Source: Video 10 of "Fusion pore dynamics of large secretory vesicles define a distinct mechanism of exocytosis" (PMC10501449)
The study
The authors dissect salivary glands from third-instar Drosophila larvae, keep them in culture medium and film large, micron-sized vesicles that carry glue proteins as they fuse with the apical cell surface. They test what actin, myosin II and BAR-domain membrane proteins, including the I-BAR protein MIM, do in this secretion.

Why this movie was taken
It follows one vesicle in a gland with one wild-type copy of MIM and one copy whose I-BAR domain is disrupted by an inserted EGFP cassette (label ΔI-BAR/+; the authors could not detect this EGFP). The single channel, shown in green, is Sqh-mCherry, the tagged myosin II light chain under its own promoter. It also gives a diffuse cytoplasmic signal, against which vesicles can be seen without a content marker. Each frame is a confocal intensity projection, taken every 12 s. The printed clock (mm:ss) runs from -00:12 to 05:24, with zero at fusion (second frame). Scale bar 1 µm.

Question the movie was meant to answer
In this genotype, what happens to the vesicle after fusion, and where and when is myosin II seen?

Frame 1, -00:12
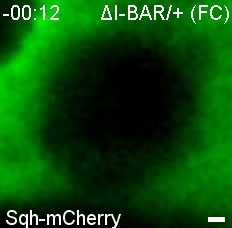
A salivary gland cell is holding a giant glue vesicle that, by the clock, will fuse with its apical surface within 12 s. The vesicle membrane encloses viscous mucin-type glue, which must pass through a fusion pore into the gland lumen. In wild-type glands, other work shows that the fused vesicle recruits an actin coat and then, roughly 20–25 s later, myosin II (PMC4686765, PMC10038153), whose contraction crumples the membrane and squeezes out the cargo. Crumpling is thought to keep vesicle membrane apart from the apical surface (PMC10038153), although an earlier study described the two as integrating after release (PMC4686765). MIM, whose I-BAR domain binds curved membrane, may help hold the pore in check. This cell has one intact copy, so the movie tests whether halving the normal gene dose alters the vesicle's fate and its myosin recruitment. The "FC" label stands for full collapse, a fate the authors also film in wild-type glands.

For now the vesicle appears intact and unfused: it excludes cytoplasmic Sqh-mCherry, leaving a rounded dark body about 9 µm across. Sqh forms no distinct rim around it, so myosin II is not detectably concentrated on its membrane; the surrounding signal is the diffuse cytoplasmic pool. The dark zone beneath the vesicle is probably the lumen, though nothing here marks the apical membrane.

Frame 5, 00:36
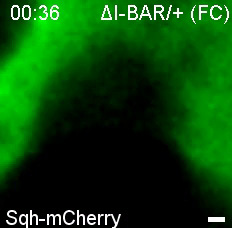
The vesicle has fused and its pore has kept widening, so the closed sac is becoming an open pocket of the apical surface. At time zero it swells slightly, by about 6% in outlined area, as wild-type vesicles also do just after fusion, probably because the mucin hydrates (PMC4686765). A fully cleared channel roughly 2 µm wide appears in the cytoplasm between vesicle and lumen. It reaches about 3–4 µm at 12 s and 6 µm at 24 s, and by 36 s the mouth is about as wide as the original vesicle. This continuity supports the earlier reading of the dark zone as lumen. The faint haze over the remaining pocket is probably cytoplasm above and below it in the projection, so its retreating edge likely marks the pore rim.

The vesicle's far end has moved only about 1 µm toward the lumen, so the change is mostly pore expansion, not even squeezing. The pocket is also losing its round shape: its deep half narrows by roughly 2 µm between 12 and 36 s while its mouth widens, turning the sphere into a cone. Sqh still forms no distinct rim, but 36 s is too early to rule out recruitment: in the authors' wild-type squeezing vesicle a clear Sqh rim appears only at about 60 s. Membrane tension, poorly restrained with one MIM copy disrupted, could be pulling the pore open. The start of full collapse fits, but a deep pocket remains.

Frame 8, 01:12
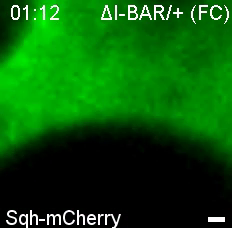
The vesicle is now collapsing fully: its pocket flattens into the apical surface, which supports reading "FC" as full collapse. The far end moves about 2 µm toward the lumen by 48 s, another 1.5 µm by 60 s, then only about 0.5 µm by 72 s. Meanwhile the shoulders of the mouth draw back into the cell, leaving a broad, shallow bowl with no neck. The slowing suggests that membrane tension is pulling a curved membrane flat, so the drive fades as curvature relaxes; pressure from the cytoplasm could contribute. The haze over the pocket is gone by 48 s, as expected if the pore rim had retreated past it.

Cytoplasm carrying Sqh-mCherry has filled the vesicle's former place. Its signal looks slightly mottled by 72 s, but Sqh forms no continuous rim on the membrane, and the bowl stays smooth rather than crumpled. Myosin-driven squeezing is therefore unlikely to explain this flattening, and the glue probably left through the wide opening.

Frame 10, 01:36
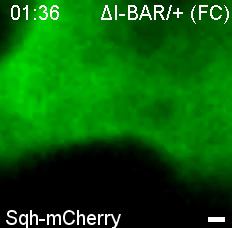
The flattened vesicle membrane is still being absorbed into the apical surface, but unevenly. The deepest part of the bowl advances roughly 0.4 µm toward the lumen by 84 s and another 0.7 µm by 96 s. In that second step, one flank bulges lumenward by about 2 µm while the opposite flank moves much less, leaving a lopsided hollow. This renewed movement weakens my earlier idea of a drive that simply fades as curvature relaxes.

A darker patch in the nearby cytoplasm, perhaps a small or out-of-focus vesicle, shifts about 1 µm the same way, while the dark body at the far corner barely moves. Local cytoplasm is therefore probably flowing in behind the membrane, although tissue movement or a shift in focal plane could contribute. Sqh-mCherry remains mottled, with at most a faint brightening beside the advancing flank and no continuous rim. Myosin II recruitment to the former vesicle membrane is still not evident.

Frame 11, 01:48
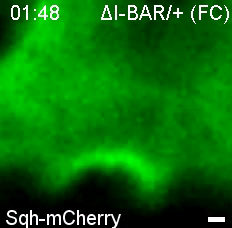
Myosin II has now concentrated on what is probably the membrane left by the collapsed vesicle, late and after most of the flattening. Between 96 and 108 s, Sqh-mCherry forms a continuous arc about 6 µm long lining the hollow, much brighter than the cytoplasm behind it, while the apical surface on either side shows no matching enrichment. The patch therefore still appears distinct from its neighbours, so my earlier picture of absorption was too simple. Its restricted coat suggests local actin assembly and Rho signalling, neither of which is labelled here. In the authors' wild-type full-collapse movie, Sqh likewise gathers at the collapse site only after the vesicle has flattened, from about 01:45, which favours a remnant of this vesicle over a second, unseen one.

The deepest part of the hollow moves almost 2 µm toward the lumen and the flanks move farther, so the hollow becomes a tighter cup roughly 5 µm across, projecting lumenward between lips. The surface farther out moves only about 0.5 µm, arguing against whole-tissue drift, although a focal shift could contribute. Myosin is probably contracting the patch inward. Arriving this late, it cannot readily explain the initial pore opening and flattening.

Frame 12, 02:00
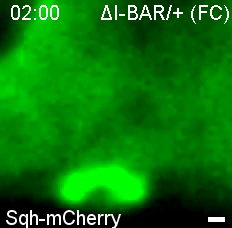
Myosin II is accumulating steeply on the collapsed vesicle's membrane, and the patch is tightening as it does. In 12 s the thin Sqh-mCherry arc becomes a thick, intense horseshoe. The signal saturates, so its amount and true thickness cannot be read. New recruitment and compaction of myosin already there could both contribute, though so sharp a rise probably needs recruitment.

The hollow inside narrows from about 4.5 to 2 µm as its walls close in, and its deepest part moves about 1 µm toward the lumen. The arc's midline also shortens, from roughly 6 to 4.5 µm, as expected if actomyosin is contracting the patch. The faint signal inside the hollow is probably blur or wall above and below it.

The neighbouring apical surface still lacks enrichment, so the vesicle has lost its shape without its membrane's contractile identity spreading outward. Myosin is therefore probably gathering flattened membrane rather than squeezing glue from a sealed sac.

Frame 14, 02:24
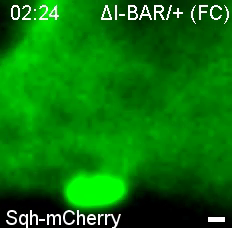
Actomyosin has probably gathered the collapsed vesicle's membrane into a compact knot at the apical surface. By 02:12 the hollow is no longer visible and the Sqh-mCherry horseshoe has become a solid, saturated mass, so either its walls have met or only a slit too narrow to resolve remains. The mass shortens along the apical surface from about 5 to 4.1 µm, then to 3.6 µm by 02:24. Its deep edge advances only about 0.5 µm, nearly all in the first 12 s, so contraction now works mainly along the surface and is slowing, as expected if folded membrane and packed actomyosin resist compression. Most of the shortening comes from one flank, perhaps because the other is better anchored.

A notch in the cytoplasmic face may mark where the walls folded together. Just behind it, a Sqh-poor area about 2 µm wide becomes clearer; it could be another vesicle or actin-rich material excluding cytoplasm. Neighbouring apical surface still lacks myosin enrichment, so the contractile patch remains confined. Saturation hides whether recruitment continues.

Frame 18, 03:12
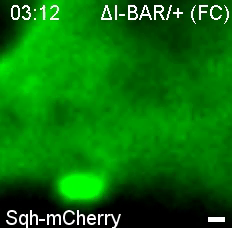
The myosin-coated remnant of the collapsed vesicle is still compacting, but more slowly. Its saturated Sqh-mCherry mass shortens along the apical surface from 3.6 to 2.6 µm, by roughly 0.2–0.3 µm every 12 s, and its depth falls from about 1.8 to 1.5 µm. The same flank as before does most of the work, retracting about 1.3 µm. The opposite flank shifts about 0.4 µm outward rather than holding still, which weakens my idea that it is firmly anchored.

Continued actomyosin contraction fits, but because the bright area shrinks in both directions, myosin may also have begun to leave, or membrane may have been removed by endocytosis; saturation prevents a choice. The cytoplasmic notch smooths out, as expected if the folds pack together. The Sqh-poor area stays just behind the mass but becomes smaller and fainter. In the last 12 s the knot moves about 0.3 µm away from the lumen, probably with the surrounding tissue. Myosin remains confined to this patch.

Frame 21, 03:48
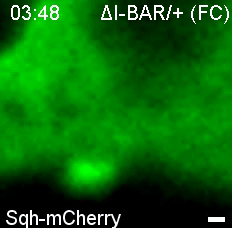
Myosin II is now probably leaving the collapsed vesicle's remnant. The saturated Sqh-mCherry mass still measures about 2.5 µm along the apical surface at 03:24. It drops to about 2 µm by 03:36, and by 03:48 only a small bright core remains within a dimmer patch. The patch's outer outline shrinks far less, to roughly 2.6 µm, so its signal is fading more than its area is contracting. This favours myosin loss, one of the options I left open earlier, over continued compaction alone.

The diffuse cytoplasmic pool does not dim to match, arguing against general bleaching, although a focal shift could contribute. Disassembly of the actin scaffold or declining Rho signalling could release the motor, and endocytosis could also remove coated membrane; none is labelled.

The remnant moves about 0.8 µm away from the lumen, and the neighbouring apical surface 0.4–0.9 µm the same way, so this is mostly tissue movement. It still protrudes about 1.3 µm into the lumen, unchanged from 03:12, with a dim lumenal skirt, so its membrane is not yet smoothed into the apical surface.

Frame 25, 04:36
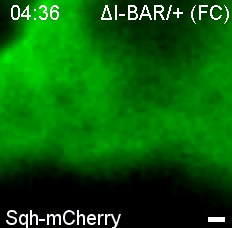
Myosin II has now left the collapsed vesicle's membrane, and the knot it held together has relaxed into the apical surface. The saturated Sqh-mCherry core is gone by 04:00. The fading then pauses: at 04:12 and 04:24 the patch still peaks almost 50% above the cytoplasm just behind it. It disappears mainly in the last step, and at 04:36 what remains is no brighter than ordinary cytoplasmic mottling. Nearby cytoplasm varies by only 10–15%, which again argues for myosin release rather than bleaching.

As it dims, the patch broadens from about 2.5 µm to 2.9 µm by 04:12 and 3.2 µm by 04:24, as expected if gathered membrane slackens when contraction weakens. The lumenal protrusion sinks along with it, by about 0.5 µm relative to the neighbouring surface up to 04:24 and by another 0.6 µm in the last 12 s, leaving a low swell. Shape and myosin are thus lost together, which fits a knot that myosin was holding, although a focal shift could exaggerate that last step.

Distinct myosin enrichment thus lasted roughly 2.5 minutes, all after the vesicle had opened. Its membrane has probably merged with the apical surface, although endocytosis could have removed some; no membrane marker separates these.

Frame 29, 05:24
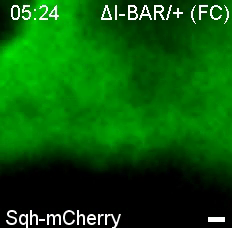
The apical surface has settled into a resting state, with no new contraction and no vesicle reforming. By 04:48 the low swell is gone and its site even lies about 0.3 µm behind the neighbouring surface, evening out again by 05:24. The surface as a whole keeps drifting a few tenths of a micron away from the lumen. Sqh-mCherry brightens weakly in places near the former patch, including a band about 2 µm long at 04:48, but no more than the mottling elsewhere in the cytoplasm, so myosin shows no sustained return. This supports the view that the vesicle's membrane lost its separate contractile identity and joined the apical surface, although without a membrane marker endocytosis remains possible.

In this vesicle, then, the pore opened and the sac flattened within about 72 s without detectable myosin enrichment; myosin then gathered the remnant from 01:48 and left by about 04:36. Weakened pore restraint in the ΔI-BAR heterozygote is a plausible cause. However, the authors' other movies show wild-type vesicles collapsing fully too, with a similar late Sqh patch, so neither the fate nor the myosin timing is unique to this genotype. One vesicle cannot show that collapse is more likely here, nor distinguish reduced MIM dose from interference by an altered protein.

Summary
Larval salivary gland cells package viscous glue into giant vesicles. In wild-type glands, other work shows that an actomyosin coat usually crumples the fused vesicle and squeezes out the glue (PMC10038153); a restrained pore is thought to keep vesicle membrane separate from the apical surface. Here, an intact vesicle about 9 µm across fused at 00:00, swelling slightly, and its pore kept widening until the mouth nearly matched the vesicle's width at 00:36. The pocket became conical, then flattened to a shallow bowl by 01:12 without detectable Sqh enrichment, probably driven by membrane tension or cytoplasmic pressure.

The hollow was still shallow and lopsided at 01:36. At 01:48 myosin II lined it, at 02:00 formed a saturated horseshoe, and by 02:12–02:24 had apparently gathered it into a compact knot. The knot kept shrinking until about 03:12. Sqh faded from about 03:36, held at almost 50% above the nearby cytoplasm at 04:12–04:24, and was indistinguishable from it by 04:36, as the knot relaxed. The surface stayed quiet to 05:24, so the remnant probably merged with it, although some membrane may have been endocytosed.

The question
After fusion, this vesicle collapsed fully: its pore opened without visible restraint and the sac flattened into the apical surface (00:00–01:12). Myosin II formed no detectable rim during that collapse. It appeared at 01:48, confined to the apparent vesicle remnant, saturated by 02:00, was fading by 03:36–03:48 and was gone by 04:36. Myosin therefore probably contracted the remnant rather than expelling glue from a closed sac.

The movie answers what happened to this vesicle and when myosin was enriched clearly, within 12 s sampling. It answers only partly for the genotype. In the authors' wild-type Sqh movies, a squeezing vesicle gains a myosin rim by about 60 s, while a fully collapsing vesicle gains a patch only after flattening, from about 01:45. This vesicle therefore behaves like a wild-type full collapse; whether the genotype makes that fate commoner needs counts. The movie does not show MIM, actin, glue or the membrane directly.

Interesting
First, the contractile patch stayed confined after the neck had disappeared. Vesicle identity may persist in lipids or Rho regulators without a diffusion barrier. I am moderately confident of the confinement but not its cause. A small second vesicle fusing there is possible, but less likely because in the wild-type collapse movies actin or myosin also gathers at the site late. Imaging a vesicle-membrane marker, PI(4,5)P2 and a Rho sensor with Sqh would test this.

Second, the 6 µm arc at 01:48 seems too small for the vesicle's membrane. A sphere about 9 µm across has about 250 µm² of surface, whereas a smooth hemispherical cup with that arc has only about 23 µm². Most membrane may already have mixed, folded or been internalised. This is a rough estimate from a projection; volumetric membrane imaging with endocytosis blocked would help.

Third, myosin came and went once, and the patch lost its shape as myosin left. A single timer started at fusion would not readily explain why myosin is seen about 45 s later in collapsing than in squeezing vesicles; perhaps spreading membrane dilutes the signal, or tension delays it, until the patch is compact. I am confident of the pulse but unsure of its trigger, with one vesicle of each kind. Comparing Rho and Sqh onset in many collapsing and squeezing vesicles would separate these.

